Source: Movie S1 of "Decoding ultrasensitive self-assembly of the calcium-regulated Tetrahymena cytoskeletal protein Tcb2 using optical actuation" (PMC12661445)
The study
The authors use patterned UV light to release calcium from a photolabile chelator (DMNP-EDTA) in solutions of purified recombinant Tcb2, a protein of the Tetrahymena cortical cytoskeleton, and ask how its behaviour depends on the calcium input. There are no cells in the sample.

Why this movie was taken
It is the basic demonstration of the assay. A 1 µl drop with 250 µM Tcb2 and 0.5 mM caged calcium is held in a thin chamber and filmed in brightfield (40x objective); there is no fluorescent marker. A digital mirror device projects 390 nm light onto a circular region; the red circle appears to mark it. The slide label gives 50 µm diameter, a 5 s pulse and 50% intensity (the main text cites 100% for this movie, so intensity is uncertain). The central square is the data; the drawings on the left (setup) and right (cartoon of the system) are schematics. A clock in seconds is printed at top left of the data, starting at 0 sec. Scale bar 100 µm.

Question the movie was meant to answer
Does local light-driven calcium release change what is visible in the Tcb2 solution, and if so where and when relative to the pulse?

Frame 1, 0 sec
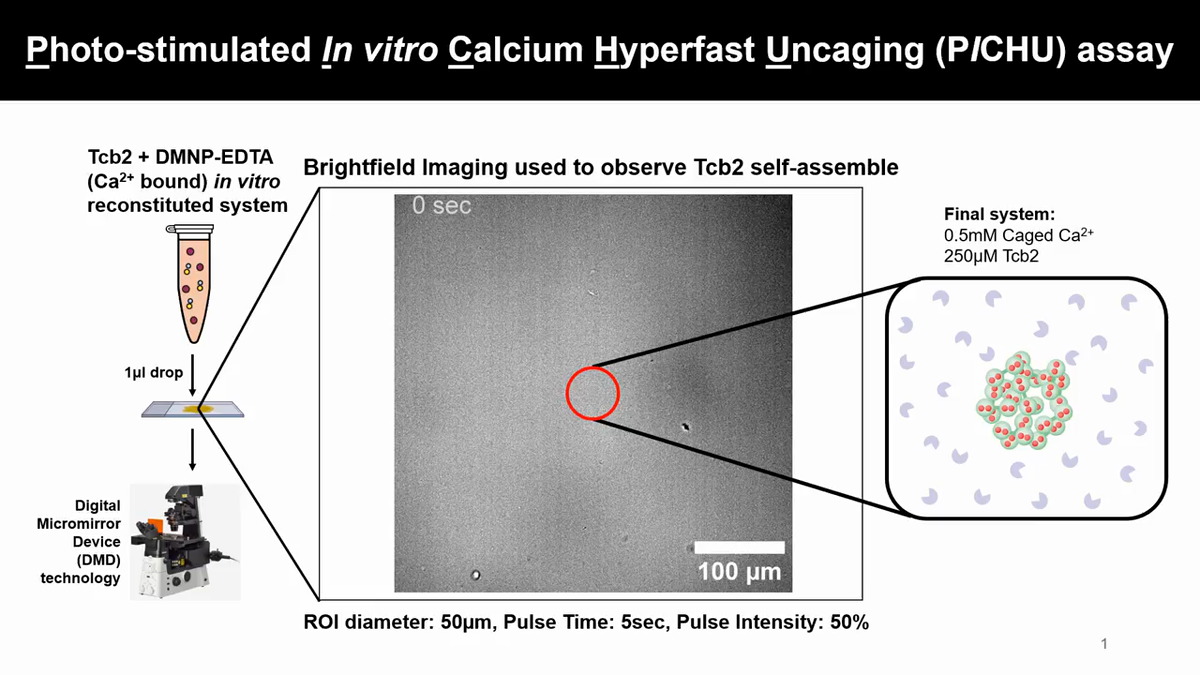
Tcb2 is a calcium-binding protein of the EF-hand family from the cortical cytoskeleton of Tetrahymena, here purified and free of membranes, motors and other cell parts. Its partner is DMNP-EDTA, a chelator that grips calcium with nanomolar affinity until near-UV light cleaves it, when its affinity falls to the millimolar range. Released calcium should then bind Tcb2, and in EF-hand proteins binding typically opens the domain and exposes hydrophobic surface, a plausible route to self-association. With 0.5 mM caged calcium and 250 µM Tcb2, full release would supply about two ions per protein. The light pulse therefore tests whether calcium alone can trigger assembly, and whether assembly stays where the calcium is freed or spreads as calcium and protein diffuse.

At clock 0 the protein appears to be dispersed and the calcium still caged: the solution inside the target circle has the same fine, even grain as the solution around it, with no network, particles or boundary. Because unlabelled brightfield shows only differences in refractive index and scattering, Tcb2 monomers or small oligomers would be invisible, so this frame excludes large assemblies but not small ones. The clustered protein in the cartoon is the authors' model, not something seen yet.

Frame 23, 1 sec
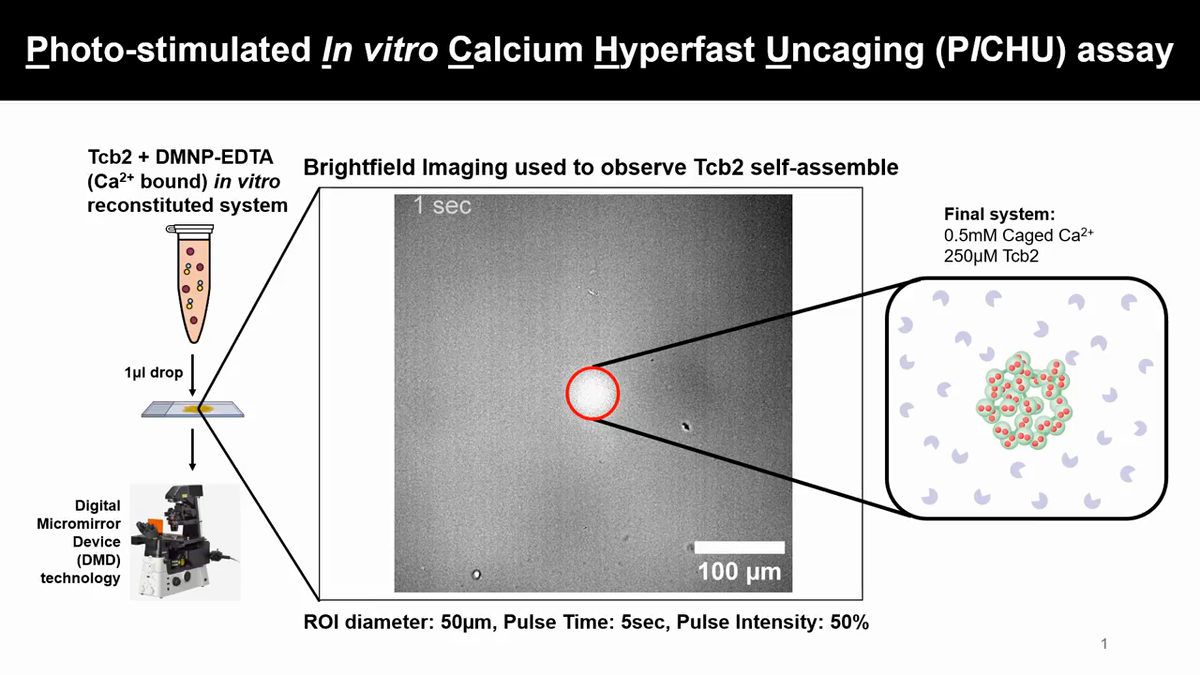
Calcium uncaging has probably just begun. Near clock 1 sec the target circle goes from the same grain as its surroundings to a bright disc in two quick steps, with faint background grain still showing through. That rise is best read as the 390 nm pulse itself reaching the camera, perhaps with some light-excited emission from the solution, rather than as assembled Tcb2, and its glare could hide early assembly.

In related Tcb2 work, DMNP-EDTA photolysis frees calcium within milliseconds [PMC13035854], so the ion supply should follow the light almost at once and continue through the 5 s pulse. Freed calcium should load nearby Tcb2 while some diffuses outward; free ions could cross the 25 µm radius in about a second or less, though binding to Tcb2 and any free chelator would slow them. Outside the circle no grain has appeared, so no visible assembly has spread beyond the lit region yet.

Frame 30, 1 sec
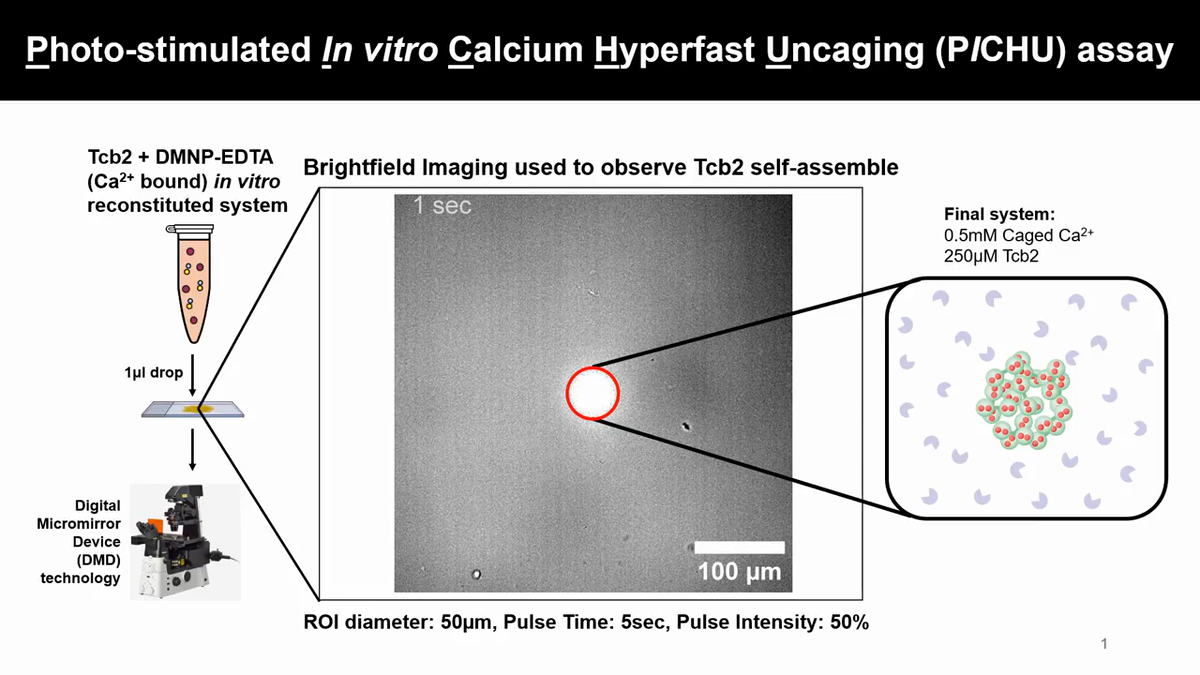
Calcium uncaging is presumably continuing, with Tcb2 inside the circle taking up more of the freed ions, but assembly still cannot be seen. Within the same clock second, the lit solution brightens from a disc with faint grain to featureless saturation, and a soft glow appears just outside the circle. A lamp still ramping up could explain the rise, as could accumulating photoproducts that emit light; photolysis of related dimethoxynitrobenzyl cages yields fluorescent products [PMC6748988]. Early Tcb2 assemblies scattering the pulse are a weaker candidate, because a companion recording of an EF-hand 4 mutant that forms no network shows a similar glare with a glow that builds around it.

The glow fades smoothly outward, with no edge, particles or network, so it is more likely stray or scattered light than a front of assembled protein. Calcium may already be diffusing past the circle, but neither the ions nor small Tcb2 oligomers would show directly here. The saturated interior now hides any network there, leaving the test for after the light goes off.

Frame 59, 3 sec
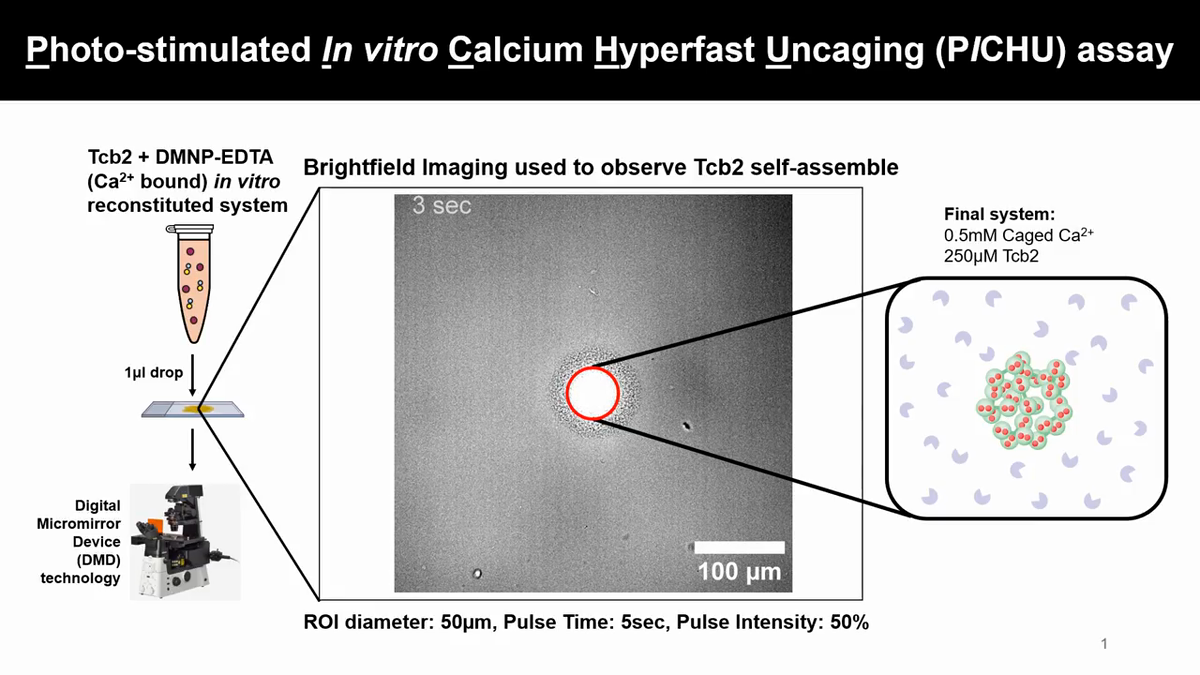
Tcb2 is now assembling visibly, and the assembled zone is spreading beyond the illuminated circle while the light is still on. Coarse bright and dark grains first appear in the solution against the rim at about clock 2 sec, roughly a second after the light came on. By 3 sec they form a nearly circular collar reaching about 20 µm past the rim, with unchanged solution beyond.

The likely mechanism is a reaction-diffusion front: calcium freed inside diffuses outward and loads nearby Tcb2, which condenses once enough is calcium-bound. Such a threshold would explain the fairly distinct edge, and binding would make the front lag behind free calcium. Stray light uncaging calcium outside the circle could contribute, since the earlier glow covered this area. Outward drift of protein assembled inside is unlikely, because once formed the grains keep their places while the edge moves past them.

The grains show dense, refractile protein, but whether they are a connected network or separate aggregates is unresolved, and glare still hides the interior.

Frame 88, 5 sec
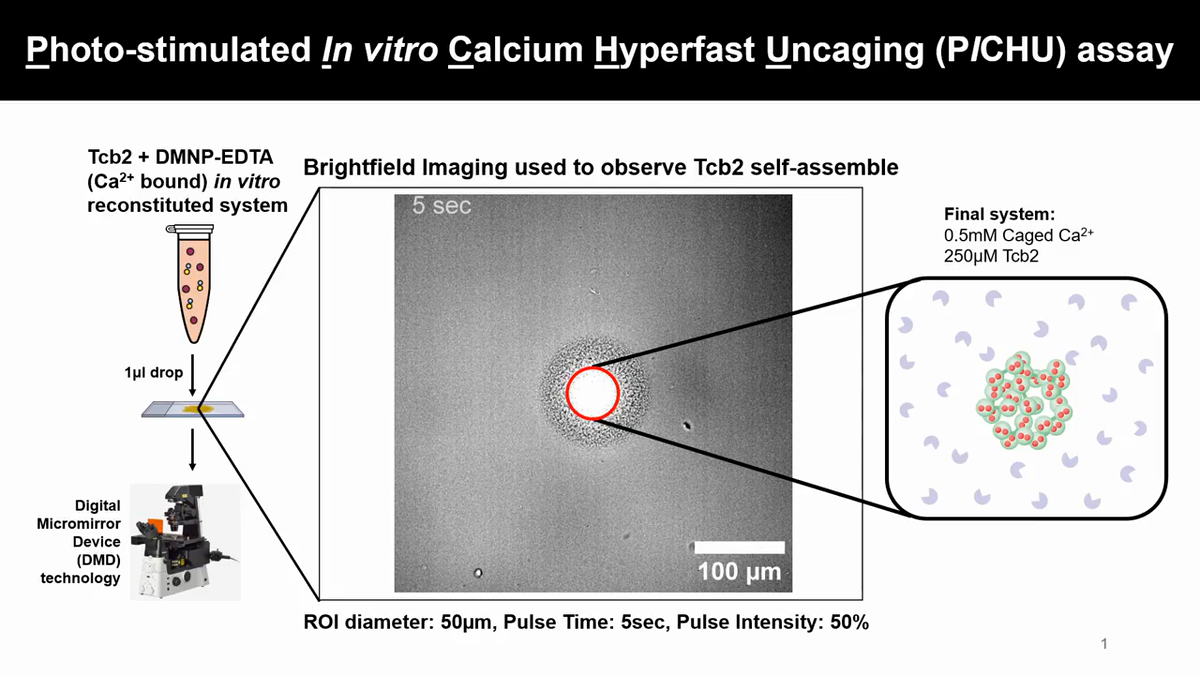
Tcb2 assembly keeps advancing into unlit solution while the pulse continues, but the front is slowing. The granular collar widens from about 20 to 33 µm past the rim, with somewhat more of that gain in the first half of the interval. It stays nearly circular, as expected if calcium diffuses outward, thins as it spreads and is captured by fresh Tcb2 and any unoccupied chelator. In related experiments the radius of a Tcb2 network grew roughly as the square root of time, a sign of diffusion-limited growth [PMC13035854].

Behind the front, the texture becomes stronger, suggesting that assemblies are gaining protein or merging. The closely packed grains look mesh-like, but brightfield cannot establish that they are connected. A dark particle well beyond the front moves by only about 1 µm and the grains show no outward motion, which argues against flow carrying the front; stray-light uncaging remains possible, although a fixed light halo alone would not readily explain the steady expansion.

Small dark specks now break the glare inside the circle, the first hint of assembled Tcb2 there, though slightly weaker glare could also unmask them.

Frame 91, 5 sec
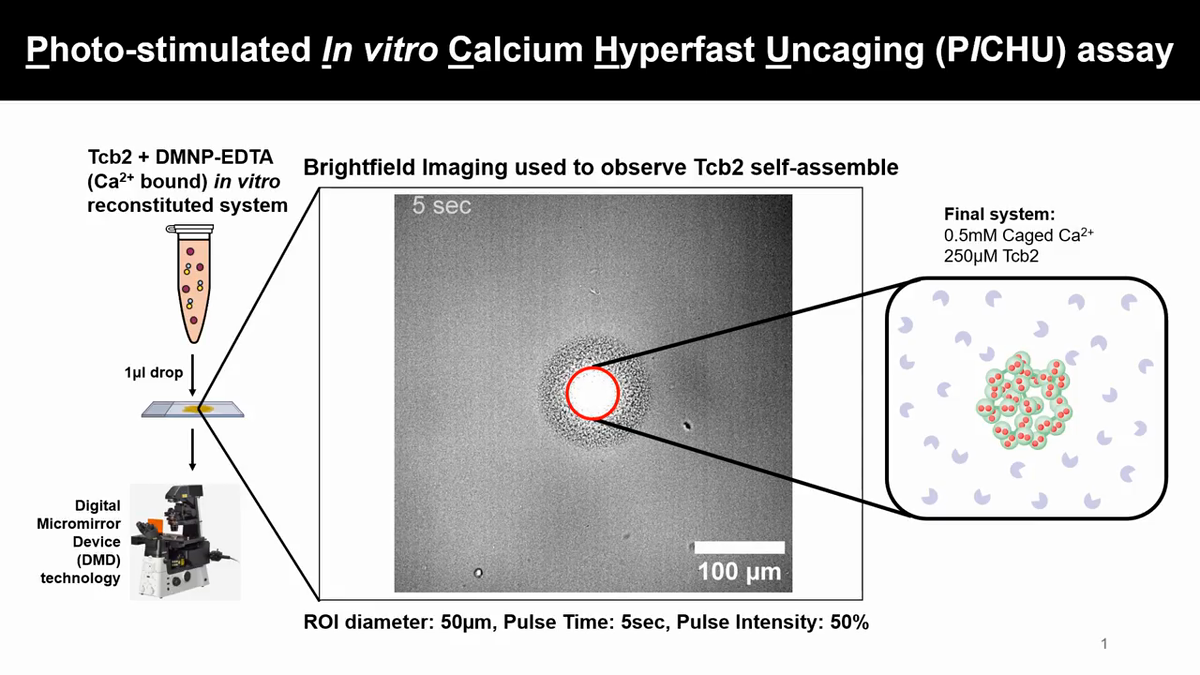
Tcb2 assembly is still advancing outward while the light stays on. These two frames are only about 0.2 s apart, and in that time the granular collar gains about 1 to 2 µm at its edge and stays nearly circular. That is near the measurement limit, but it corresponds to several micrometres per second, so the front is moving at roughly the pace of the preceding seconds rather than stalling. Calcium is probably still being freed inside and crossing the zone to load fresh Tcb2 at the edge.

The assembled zone keeps its coarse texture, with weaker grain at the outer margin, as expected if the newest assemblies there are smaller or sparser. The solution beyond remains unchanged. Inside the circle, the dark specks do not clearly multiply and the glare persists, so assembly there is still unresolved. The pulse has not visibly ended, so these frames cannot yet show whether the front needs continued calcium release or can advance on calcium already freed.

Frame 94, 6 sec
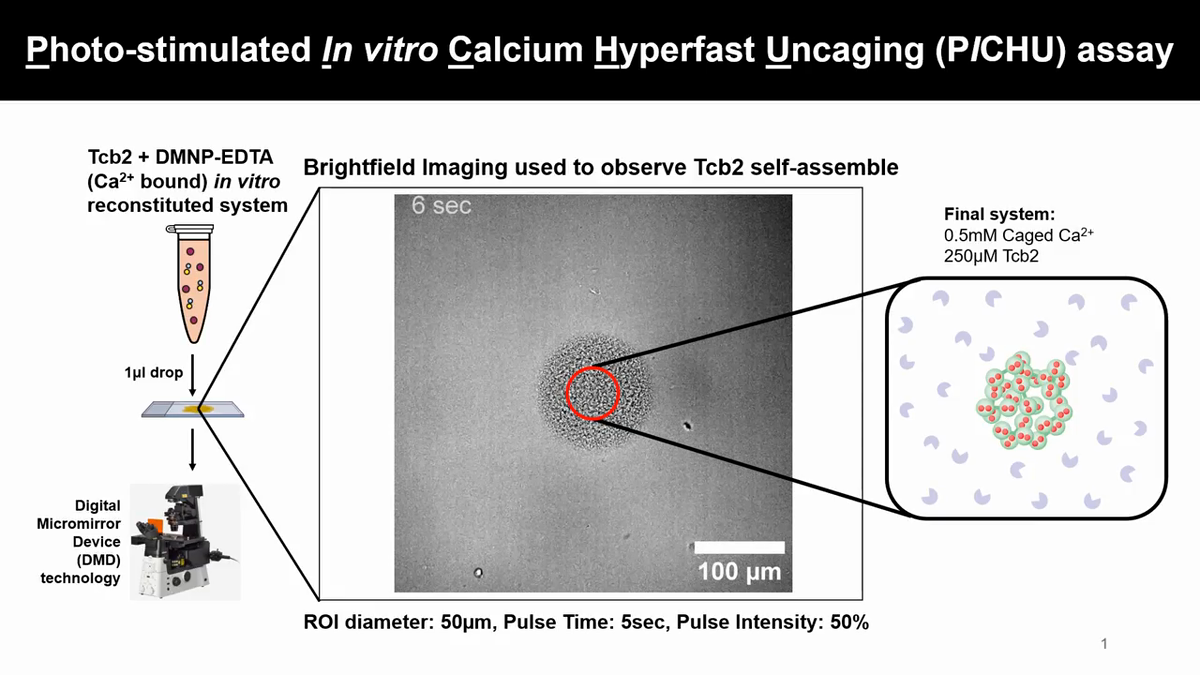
Tcb2 has assembled throughout the illuminated circle as well as around it. The pulse ends close to clock 6 sec, as expected for 5 s of light starting near 1 sec, and the glare vanishes to reveal dense grain that runs across the rim into the collar. This confirms that the saturated disc was pulse-dependent light, while the grain is material that outlasts it. Because glare hid the interior, its assembly could have begun before, with or after the collar's.

The interior grain matches the inner collar's in size and contrast, and the circle is slightly the darker of the two, so at least as much light-scattering material seems to have built up where calcium was released. The outermost collar is weaker, in keeping with sparser, newer assembly toward the edge.

The outer edge gains only about 2 to 3 µm and the solution beyond stays unchanged. Uncaging should now have stopped, so further growth would have to use calcium already freed; part of this small gain may predate lights-off or be faint grain unmasked as the glare went. The assemblies show no immediate dissolution, suggesting that enough calcium remains bound to hold them, though connectivity is still unresolved.

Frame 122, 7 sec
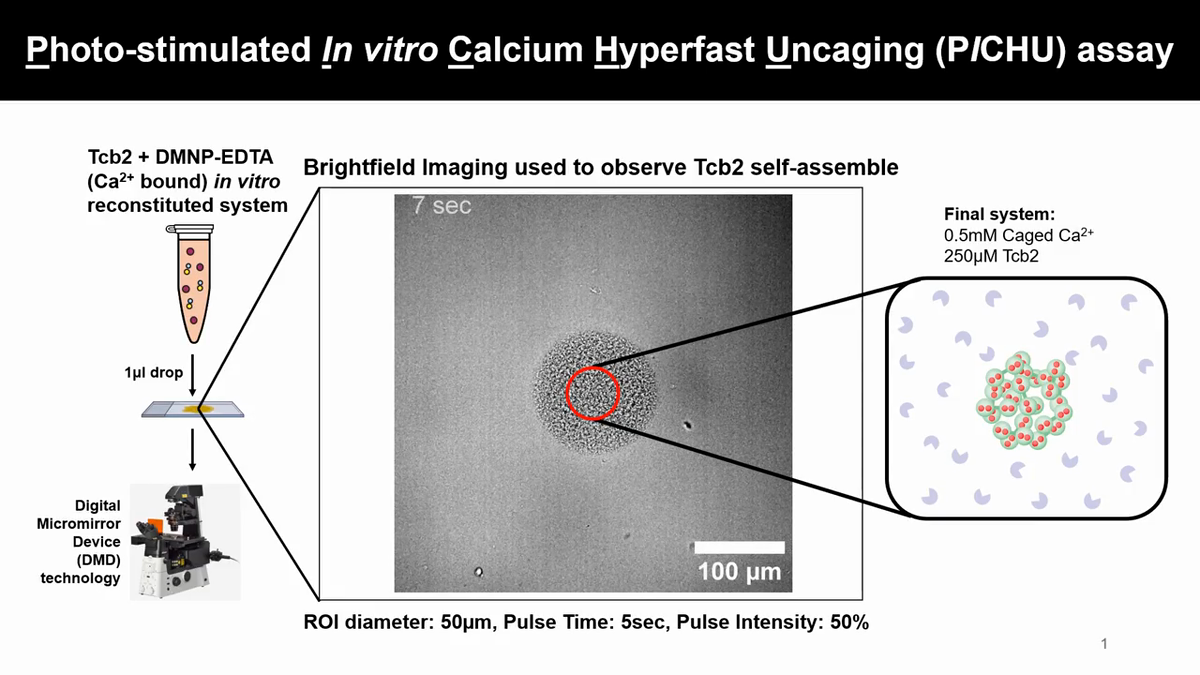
Tcb2 keeps assembling outward after the uncaging light has gone off, so the front does not need continuous illumination. Over nearly two seconds without glare, the assembled zone gains roughly 5 µm all round, reaching about 40 µm past the rim, at about half the speed it had during the pulse. The margin also becomes darker and grainier, so protein is being added there. The best explanation is that calcium already freed, or carried on mobile Tcb2 or chelator, continues down its gradient and loads fresh protein at the edge. As that finite supply spreads and is captured, the front should slow and eventually stop.

Ongoing stray-light uncaging cannot drive this step, although delayed assembly where stray light fell earlier could still contribute. Related Tcb2 networks have been reported to relax outward when the light goes off [PMC13035854], but here the existing grains show no outward movement while the edge advances, so swelling of the assembled material is unlikely to account for the gain.

The grain in the circle and inner collar changes little and shows no clearing at the centre. Enough calcium therefore seems to remain bound to hold the assemblies together.

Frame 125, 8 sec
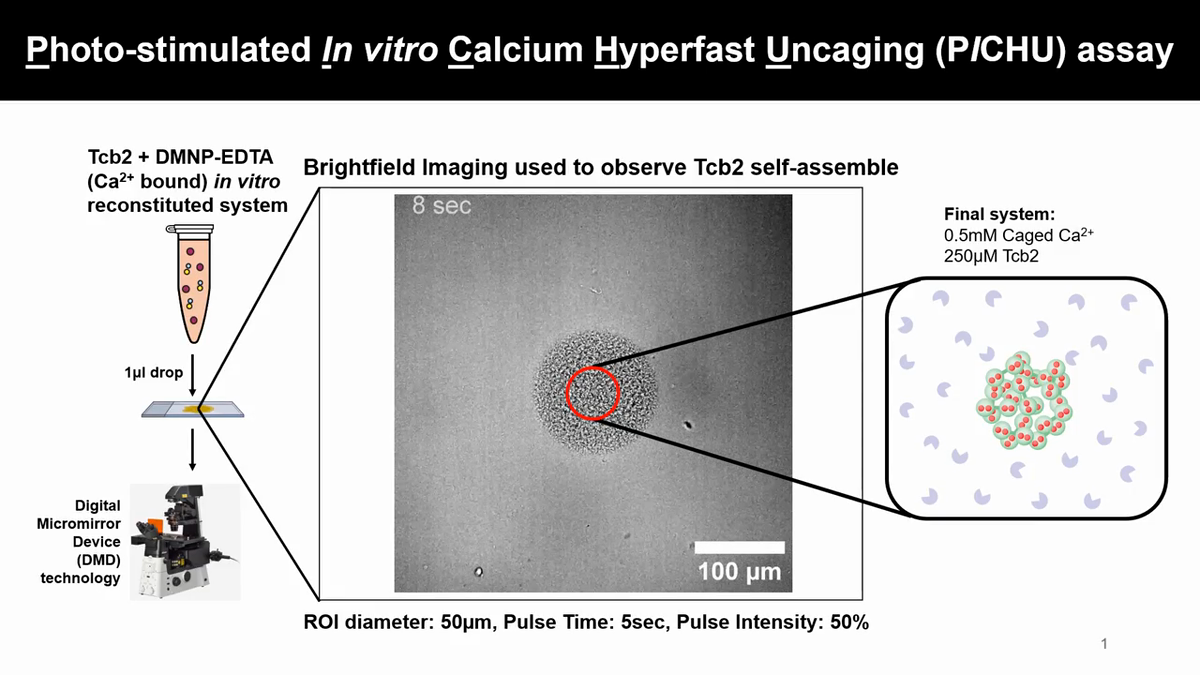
Tcb2 holds its assembled zone with no measurable change, but only about 0.2 s separates these frames although the clock ticks from 7 to 8. The front moves outward by no more than about 0.5 µm, which is what the slow post-pulse advance could give in so short a time. It therefore cannot yet be said to have stopped. With uncaging over, the remaining mobile calcium should be getting too dilute at the edge to bring fresh Tcb2 to its assembly threshold; unassembled protein should still be available outside, so calcium is the likelier limit.

The assembled zone covers about 5.7 times the drawn circle. Calcium caged initially in the circle, spread evenly over that zone, would give only about 0.35 ion per Tcb2. Probably fresh caged calcium diffused into the light during the pulse, as proposed for related Tcb2 networks [PMC13035854]; stray light may also have added some, or partial loading may suffice for assembly.

The grain persists from centre to margin without clear coarsening or retraction, so the assemblies outlast the light by at least about two seconds.

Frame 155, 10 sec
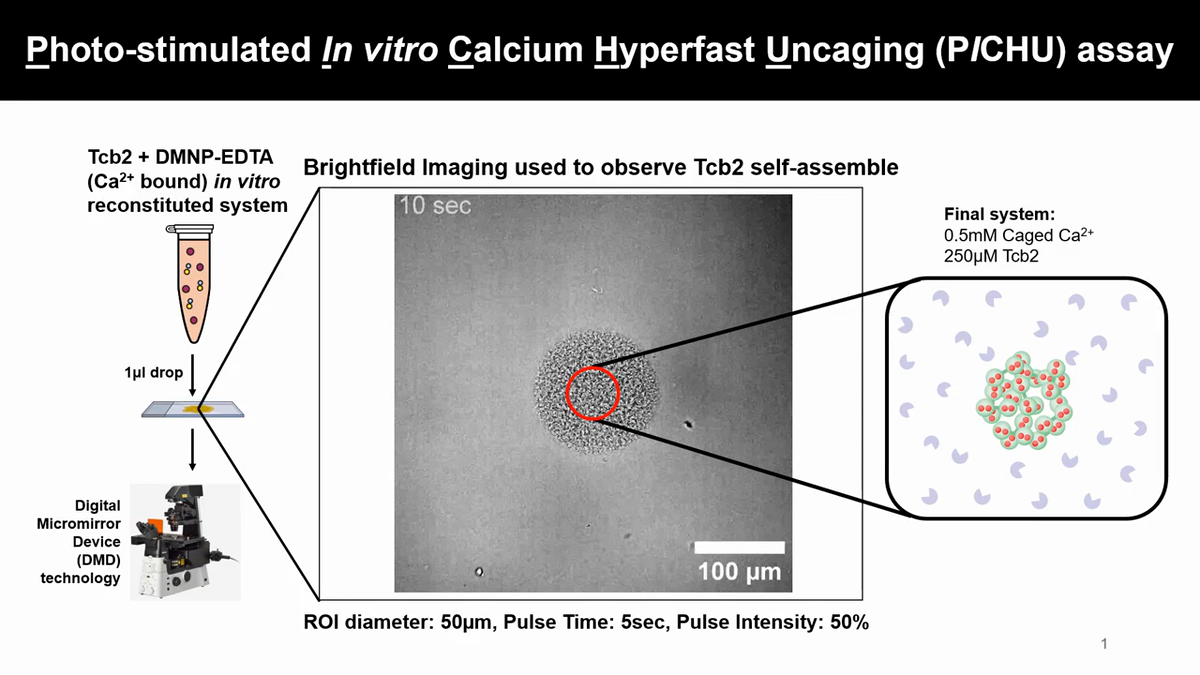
Tcb2 assembly has now stopped spreading, about two seconds after the light went off. Over these two seconds the front moves by less than about 1 µm, within measurement error, and grain still fills the zone from centre to margin with no clear clearing or contraction. The whole zone does become slightly less dark against the surrounding solution, by about 5 to 7%, late in the interval. That is a small first hint that the assemblies are scattering less light.

Unbound calcium should diffuse tens of micrometres in this time, so the stable edge suggests that most calcium is held by assembled Tcb2 or recaptured by chelator. In a companion recording with a calcium indicator, free calcium falls by nearly half within about a second of the light going off, and it falls quickly even without Tcb2, so recapture by intact chelator is probably fast. Calcium that escapes would then stay too low to trigger assembly. The assemblies nonetheless last at least four seconds in the dark, which suggests that they come apart more slowly than free calcium disappears.

